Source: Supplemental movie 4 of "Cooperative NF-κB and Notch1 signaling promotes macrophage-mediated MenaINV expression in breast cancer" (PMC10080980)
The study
The authors ask how contact with macrophages changes gene expression in breast cancer cells. They use cultured tumour cells, macrophage co-cultures and mouse tumours, and test what the NF-κB and Notch1 pathways do, separately and together.

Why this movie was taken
It is the combined-treatment condition in a set of four (control, TNFα, Jagged1, both). It shows one representative MDA-MB-231 human breast cancer cell, serum starved overnight and stably expressing GFP-p65 (green), a fusion of GFP to the NF-κB transcription factor p65. The reporter is read by its location: cytosol when NF-κB signalling is inactive, nucleus when active. One image was taken before treatment. TNFα (10 ng/ml, activates NF-κB) was then added, and after 10 min of imaging was washed out and replaced with medium containing Jagged1 (a Notch1 ligand; 80 µM, printed as "μm"). Live epifluorescence, 40× objective, about one image every 2.5 min for 240 min. Single panel; no clock or scale bar is visible in the frames supplied.

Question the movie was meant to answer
Where is GFP-p65 in the cell during the combined treatment, and does its distribution change over the four hours?

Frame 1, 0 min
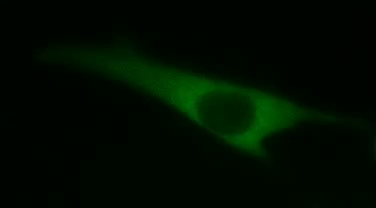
This MDA-MB-231 cell is holding its NF-κB in reserve: GFP-p65 fills the cytoplasm and is largely excluded from the nucleus, which stands out as a dark oval in the cell body, at roughly 0.4 of the cytoplasmic signal. Some of that faint signal may be cytoplasm above and below the nucleus, since epifluorescence collects out-of-focus light.

From other work, p65, usually paired with p50, is retained by IκB proteins, which mask its nuclear localisation signal and favour export. TNFα binding to TNFR1 activates the IKK complex, which marks IκBα for destruction and frees p65 to enter the nucleus, typically within tens of minutes. There p65 induces its own inhibitor; newly made IκBα can strip it from DNA and carry it back out. A sustained TNFα stimulus can therefore give oscillations, whereas a short pulse gives a single peak (PMC2848210). Jagged1 instead triggers cleavage of Notch1, whose intracellular domain enters the nucleus as a transcriptional co-activator. The experiment asks where p65 goes, and for how long, when Jagged1 follows a 10-min TNFα pulse.

The cell is spindle-shaped, with a long process at one end and a thinner one at the other, the mesenchymal form typical of this line. Serum starvation has probably helped keep basal signalling low, giving a clear baseline for detecting nuclear entry.

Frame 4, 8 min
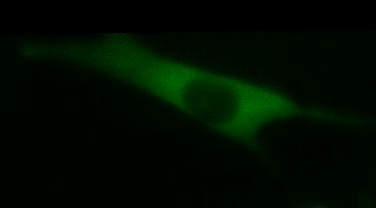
About 8 min in, with TNFα present, the cell still keeps its p65 in the cytoplasm, with no detectable import. The nucleus holds at about 0.4 of the cytoplasmic signal, as at the start, and its interior has not brightened. Its softer edge is therefore more likely a small focus change than the first p65 entering, and the cell's lower corner has blurred too.

A lag is expected. In other cells, TNFR1 must first assemble its signalling complex and activate IKK, which then has IκBα phosphorylated, ubiquitinated and degraded; p65 accumulates in the nucleus only after enough inhibitor is lost. Those steps are probably under way here, but GFP-p65 reports only location and cannot show them. Jagged1 has not yet been added, so anything seen so far cannot be attributed to it.

The cell meanwhile reaches out: its broad process extends, its tip becomes brighter, and the nucleus shifts the same way while the base of the thinner process stays put. This is probably ordinary protrusion, though a TNFα effect cannot be excluded.

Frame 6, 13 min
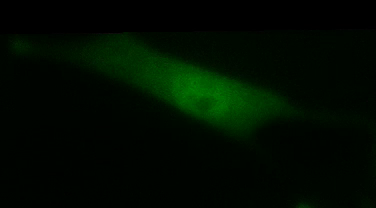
NF-κB has switched on: p65 has moved into the nucleus within about 5 min. The nucleus was still dark at 8 min, nearly matched the cytoplasm by 10 min, and is now about 1.7 times as bright as it, while the cytoplasm and the thin process have dimmed. The cell's total fluorescence is almost unchanged, and blur alone would not reverse the contrast, so this is real redistribution of existing GFP-p65, too fast to be new synthesis. A darker patch inside the nucleus is probably a nucleolus, which p65 largely fails to enter; its visibility supports a truly nuclear signal.

The abruptness suggests that IκBα has now fallen low enough to expose p65's nuclear localisation signal, letting importins carry it through the pores faster than it is exported. The medium change to Jagged1 is due at about this time, but entry was well advanced by 10 min, so TNFα is the likely driver; Notch1 signalling would scarcely have had time to contribute.

The broad process has kept extending, and the nucleus has followed it.

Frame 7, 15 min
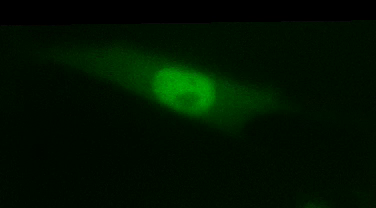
Most of the rise is done: this cell's p65 is now strongly concentrated in the nucleus. GFP-p65 fills a sharply bounded nucleus about three times brighter than the nearby cytoplasm, while the cell body has dimmed further. That opposite change points to p65 draining from one compartment into the other, although sharper focus on the nucleus may exaggerate the contrast. The dark patch inside the nucleus is clearer, which strengthens its reading as a nucleolus within p65-filled nucleoplasm.

Import still greatly exceeds export, probably because IκBα is now largely degraded and its resynthesis has not caught up; binding to DNA may also help hold p65 inside. The nucleus gains only a little more signal than in each of the two preceding intervals, so this continues the same influx and is not a new burst. The background brightens abruptly and the field shifts at this point, which probably marks the wash and medium change, so the real gap could be longer than 2.5 min. If so, Jagged1 has only just arrived, and this influx still fits TNFα signalling begun before the wash, which removes ligand but not active IKK.

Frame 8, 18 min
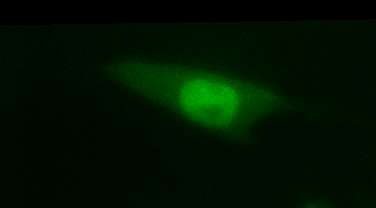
P65 stays concentrated in the nucleus; the new event is that the cell has pulled in. The long process has retracted toward the cell body, while the nucleus has shifted toward the opposite end and become shorter and rounder. A neighbouring cell at the edge of the field has stayed put, so this is movement within the cell, not stage drift. The retracted end also has a clear tip and brighter cytoplasm, so it has not simply faded from view.

Such a fast retraction probably means adhesions at that end released and actomyosin tension drew it in. TNFα can raise Rho-driven contractility in other cells, but disturbance from the medium change, or ordinary migration, could do the same.

The nucleus and cytoplasm both look slightly brighter. A shortened, thicker cell would give that in epifluorescence, so I read neither further import nor p65 returning. IκBα feedback has not visibly begun to clear the nucleus.

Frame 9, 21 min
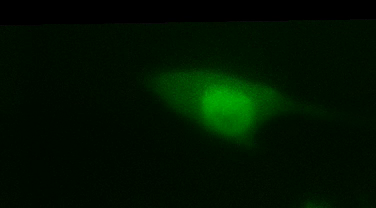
The cell keeps pulling its body toward the thinner process while p65 stays mostly nuclear. The broad end has retracted again, farther than the nucleus has moved, so the cell is still shortening. The nucleus has advanced the same way and become rounder, while the neighbour has not moved. The thinner process now shows as a continuous strand, so that end probably remains anchored while actomyosin contraction draws in the other. Because the movement has continued in one direction, it looks more like rear retraction during migration than a single recoil from the medium change, though slow contraction without net migration remains possible.

The nucleus-to-cytoplasm contrast is slightly lower, and the nucleolar patch is less distinct. The nuclear edge has blurred too, so thickening and a focus change probably explain this better than export. In other cells, resynthesised IκBα usually takes longer to clear p65, and nothing here separates a Jagged1 effect from the TNFα response.

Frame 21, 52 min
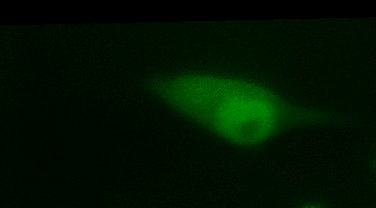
The NF-κB response has passed its peak, and p65 has partly returned to the cytoplasm. Nuclear GFP-p65 falls by about a fifth from 21 to about 44 min while the cytoplasm behind the nucleus brightens; both then level off to 52 min, leaving the nucleus about 1.7 times as bright as its surroundings. The cell's total fluorescence hardly changes, so bleaching is not the cause, and blur is unlikely because the nucleolar patch has become clearer. Nuclear spreading or cell thickening could contribute, but net export fits best.

With TNFα washed out, IKK activity has probably fallen, letting newly made IκBα accumulate, enter the nucleus and carry p65 out. The slow exit, compared with the rapid entry, suits a feedback that needs transcription and translation. The levelling from about 44 min suggests that export has already slowed to match import, with substantial p65 still nuclear; whether Jagged1 is prolonging that cannot be judged from this cell alone.

The broad end has stopped retracting, which weakens my reading of sustained rear retraction. The nucleus nevertheless keeps shifting toward the thinner process, and a small protrusion beside it is withdrawn after 41 min, so the cell is still remodelling.

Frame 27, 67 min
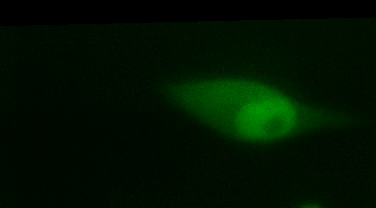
P65 export has stalled: instead of continuing to even out, GFP-p65 is again more clearly nuclear. The nucleus stays as bright or slightly brighter while the surrounding cytoplasm dims, mostly after 57 min. Bleaching alone would not raise the contrast, but a sharper nuclear edge, or thinning of the cytoplasm as the cell changes shape, could account for part of it. I therefore read this as a halt in export, perhaps with modest re-entry, not a definite second wave. Underneath, import and export have probably come close to balance, with too little IκBα to clear the remaining p65. Residual IKK activity or a Jagged1 input could do that, but this cell alone cannot separate them.

The broad end is retracting again and the nucleus advances toward the thinner process, whose visible tip holds roughly in place while the neighbour stays put. The halt I noted at 52 min was thus a pause, and rear retraction during slow migration again looks likely.

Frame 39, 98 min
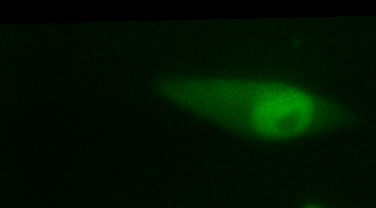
The cell is holding a substantial share of its p65 in the nucleus, well over an hour after the TNFα pulse ended, and its nuclear enrichment is slowly recovering. From 67 to 98 min nuclear GFP-p65 stays about as bright and the nucleolar patch remains dark, while the cytoplasm dims by about a seventh, so the nucleus goes from about twice to about 2.2 times its surroundings. This supports the stall in export. Shallow re-entry of p65 could explain it, but so could a thinning body, so I would not call it a definite second wave. Newly made IκBα is probably too scarce, or too quickly degraded, to clear the rest. Jagged1–Notch1 input could sustain this, as could lingering IKK activity; in the TNFα-only cell, nuclear enrichment was already declining by this time.

The nucleus keeps moving toward the thinner process, fastest after about 88 min, and that process becomes shorter and broader at its base. The opposite end does not retract; it tapers and extends slightly, then holds. That weakens my 67-min reading of rear retraction: this is better described as nuclear repositioning, probably by actomyosin or microtubule motors, without clear net migration.

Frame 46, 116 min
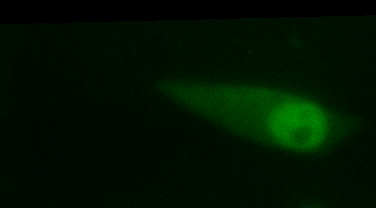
This cell still keeps p65 enriched in its nucleus nearly two hours after the TNFα pulse, with no new wave of import or export. GFP-p65 dims slightly in both nucleus and cytoplasm while the contrast between them stays similar, which fits bleaching or a change in cell thickness better than redistribution. The enrichment regained by 98 min is therefore holding, probably with import and export near balance. Whether Jagged1 helps to hold p65 there remains open.

The nucleus keeps moving toward the thinner process, slowly at first and faster after 111 min, and becomes rounder. The cell body narrows behind it, yet the opposite tip holds its place, supporting nuclear repositioning without clear net migration. That end is probably still anchored while cytoskeletal forces move the nucleus. The nucleolar patch becomes rounder and more compact, perhaps because the nucleus has turned or relaxed in shape; it still largely excludes p65.

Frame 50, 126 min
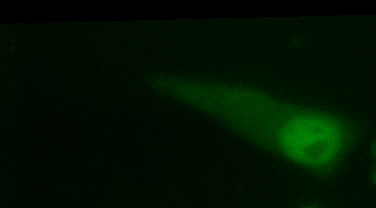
The cell keeps p65 enriched in its nucleus at about two hours, so the plateau continues. GFP-p65 dims slightly in both the nucleus and the cytoplasm, but their contrast is little changed, which again fits bleaching or thinning better than export. Import and export are therefore probably still near balance.

The cell is now lengthening: the nucleus moves farther toward the thinner process, while the opposite tip tapers and extends away from it, mostly after 124 min. The body between them narrows, probably as cytoplasm is drawn out between two attached ends. The thinner process is faint, and a small bulge appears beside the nucleus on its lower flank, perhaps a new protrusion steering that end.

The nucleolar patch grows larger and more elongated, and a second, fainter p65-poor patch appears by 126 min. Nuclear flattening or rotation probably brings the nucleoli into view; actual nucleolar growth would be unlikely this quickly. Another GFP-p65 cell enters beside the nuclear end, without visible contact.

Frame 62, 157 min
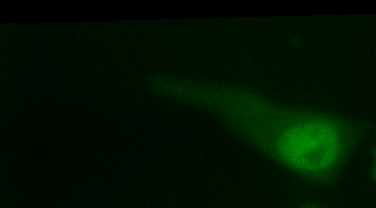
The cell still holds p65 in its nucleus more than two hours after the TNFα pulse, with no sign that feedback is finally clearing it. From 126 to 157 min nuclear GFP-p65 stays level, at about 2.5 times the cytoplasm right beside it, which hardly changes; only the narrowing tail dims. That local dimming fits thinning of the tail. Export should lower the nuclear signal and brighten the cytoplasm around it, and strong bleaching should dim the nucleus too, so neither is evident here. The large nucleolar patch persists, while the second becomes less distinct, probably through a small change in nuclear tilt or focus.

The lengthening I noted at 126 min has stopped: the nucleus has nearly halted, drifting only slightly toward the lower flank, and the opposite tip holds its place. The body behind the nucleus keeps narrowing into a slender tail, while faint cytoplasm flares around the nuclear end. The cell is probably drawing cytoplasm forward from a still-anchored rear, a front–rear polarity typical of mesenchymal cells, but no net migration has followed yet.

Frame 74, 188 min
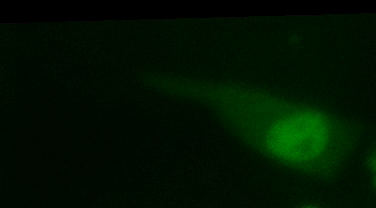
The cell still holds p65 in its nucleus about three hours after the TNFα pulse. From 157 to 188 min GFP-p65 dims by about 5% in both the nucleus and the cytoplasm behind it, so their contrast is unchanged. That fits slow bleaching or thinning better than export. The nucleolar patch becomes smaller and fainter, probably through a change in nuclear tilt or focus. No clear second wave or clearance has occurred. In the TNFα-only cell of the same set, by contrast, p65 had left the nucleus by about this time, which would fit a Jagged1 effect, although one cell per condition cannot establish it.

The nucleus has reversed direction: it drifts slowly back toward the long tail, fastest after about 178 min, while cytoplasm spreads into a broader, thin fan ahead of it. The tail tip thins without retracting, and the body at its base widens. The forward end is probably spreading as the nucleus is drawn back toward the centre by cytoskeletal forces. This weakens my 157-min idea that cytoplasm was being drawn steadily forward; the cell is remodelling between two held ends, without net migration.

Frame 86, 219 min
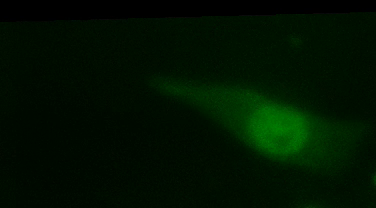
The cell still keeps p65 enriched in its nucleus more than three and a half hours after the TNFα pulse, though the enrichment may be starting to weaken. Nuclear GFP-p65 dims by about 6% from 188 to 219 min while the cytoplasm beside it holds and that behind it brightens somewhat. Bleaching alone would dim both, so slow export is possible. However, the contrast right at the nucleus hardly changes, the nuclear edge softens, and the nucleus has moved into a thicker part of the body, so position and focus could explain much of it. The p65-poor nucleolar patch persists, which argues that p65 is still truly nuclear.

The nucleus continues toward the tail, fastest between about 199 and 206 min. The tail tip now draws in slightly while becoming brighter, so it is shortening, not fading. Cytoplasm still fills the broad fan at the other end. Cytoskeletal forces are probably recentring the nucleus between two spread ends, with the tail's adhesions beginning to yield.

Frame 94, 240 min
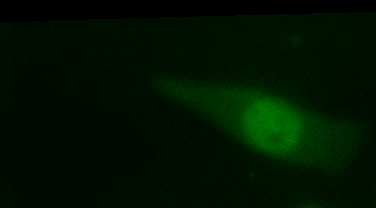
The cell ends the movie with p65 still enriched in its nucleus, nearly four hours after the TNFα pulse, but the enrichment is slipping slowly. From 219 to 240 min nuclear GFP-p65 dims by a further 3% or so while the cytoplasm beside it holds or brightens slightly; the nucleus is now about 10% dimmer than at 188 min and about 2.2 times its surroundings. The nucleolar patch stays darker than the nucleoplasm. Slow export remains possible, though bleaching, focus and thickness could account for a change this small.

Across the movie, p65 entered rapidly, partly returned to the cytoplasm by about 44 min, regained contrast between about 57 and 100 min, then stayed nuclear without a return to baseline. Incomplete IκBα feedback, with import and export near balance, would explain this. In the TNFα-only cell p65 was cleared completely by this time, so Jagged1–Notch1 signalling may help sustain it; one cell per condition cannot prove that, and nuclear location alone does not prove transcription.

The nucleus moves slightly farther toward the tail, mostly after 227 min, while the tail tip draws in a little. This fits continued recentring by cytoskeletal forces, with the tail's adhesions slowly yielding.

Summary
NF-κB works here as a shuttle: IκB holds p65 in the cytoplasm until TNFα signalling destroys it, and newly made IκBα can later carry p65 back out. That mechanism is known from other work; the reporter shows only p65's location. At 0 min this MDA-MB-231 cell kept GFP-p65 in the cytoplasm around a dark nucleus, at about 0.4 of the cytoplasmic signal. After TNFα, that did not change to about 8 min; the two compartments matched by 10 min, and p65 was strongly nuclear by 15–18 min. From 21 to about 44 min it partly returned to the cytoplasm, leaving the nucleus about 1.7 times as bright. From about 57 to 100 min the contrast recovered to above 2, mainly because the cytoplasm dimmed, through shallow re-entry or thinning. The nucleus then stayed enriched, slipping slightly after about 190 min to about 2.2 times its surroundings at 240 min. Import and export were probably near balance, with too little IκBα feedback to clear the rest.

Meanwhile the cell extended its broad process during TNFα, then retracted it by 21 min. The nucleus moved toward the thinner process until about 130 min, held there, and from about 178 min moved back as a fan of cytoplasm spread at that end.

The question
GFP-p65 is cytoplasmic before treatment (0 min), becomes strongly nuclear by 15–18 min, redistributes partly to the cytoplasm by about 44 min, and stays enriched in the nucleus through 67, 157 and 240 min. Its distribution therefore changes clearly, and it does not return to baseline within four hours.

The companion movies sharpen this. The control cell kept p65 out of its nucleus throughout the frames supplied. In the TNFα-only cell p65 also entered, but the nucleus fell below the cytoplasm after roughly two hours and was back to its starting darkness by roughly three. With Jagged1 alone, the two cells in view kept p65 cytoplasmic for more than three hours; late on, one cell's nucleus rose to match its cytoplasm. The entry here is thus a TNFα response, already under way before the wash, and the persistence fits an added Jagged1 effect. One representative cell per condition cannot prove that, focus, thickness and bleaching blur the later levels, and nuclear location does not prove transcription.

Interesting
First, p65 settles at an intermediate nuclear level after a partial dip, whereas a short TNFα pulse is reported to give a single peak (PMC2848210). Jagged1 input, weak IκBα feedback, lingering IKK activity or excess GFP-p65 could cause this; A549 cells hold p65 in the nucleus after TNFα alone (PMC2848210), so cells differ. I am sure of the persistence, less sure that the recovery in contrast is re-entry. A 6DT1 cell given both treatments also dips and then becomes clearly nuclear again. Tracking many cells with a nuclear marker, measuring IκBα and tagging endogenous p65 would test it; blocking IKK or Notch cleavage after the wash would separate inputs.

Second, the long process, which had been extending, is pulled in by 18–21 min, just after the break that probably marks the medium change. The TNFα-only cell kept its long processes over the same period, so the wash is a more likely trigger than TNFα, though Jagged1 or chance cannot be excluded. A mock medium change and a ROCK inhibitor would help; the timing makes a transcriptional cause unlikely.

Third, the nucleus travels toward one end and later returns, with little net migration. The movement is clear; motors or actomyosin are guesses. Labelling nucleus, actin and microtubules, then inhibiting myosin II or dynein, would test this, with untreated cells showing whether it is ordinary behaviour.

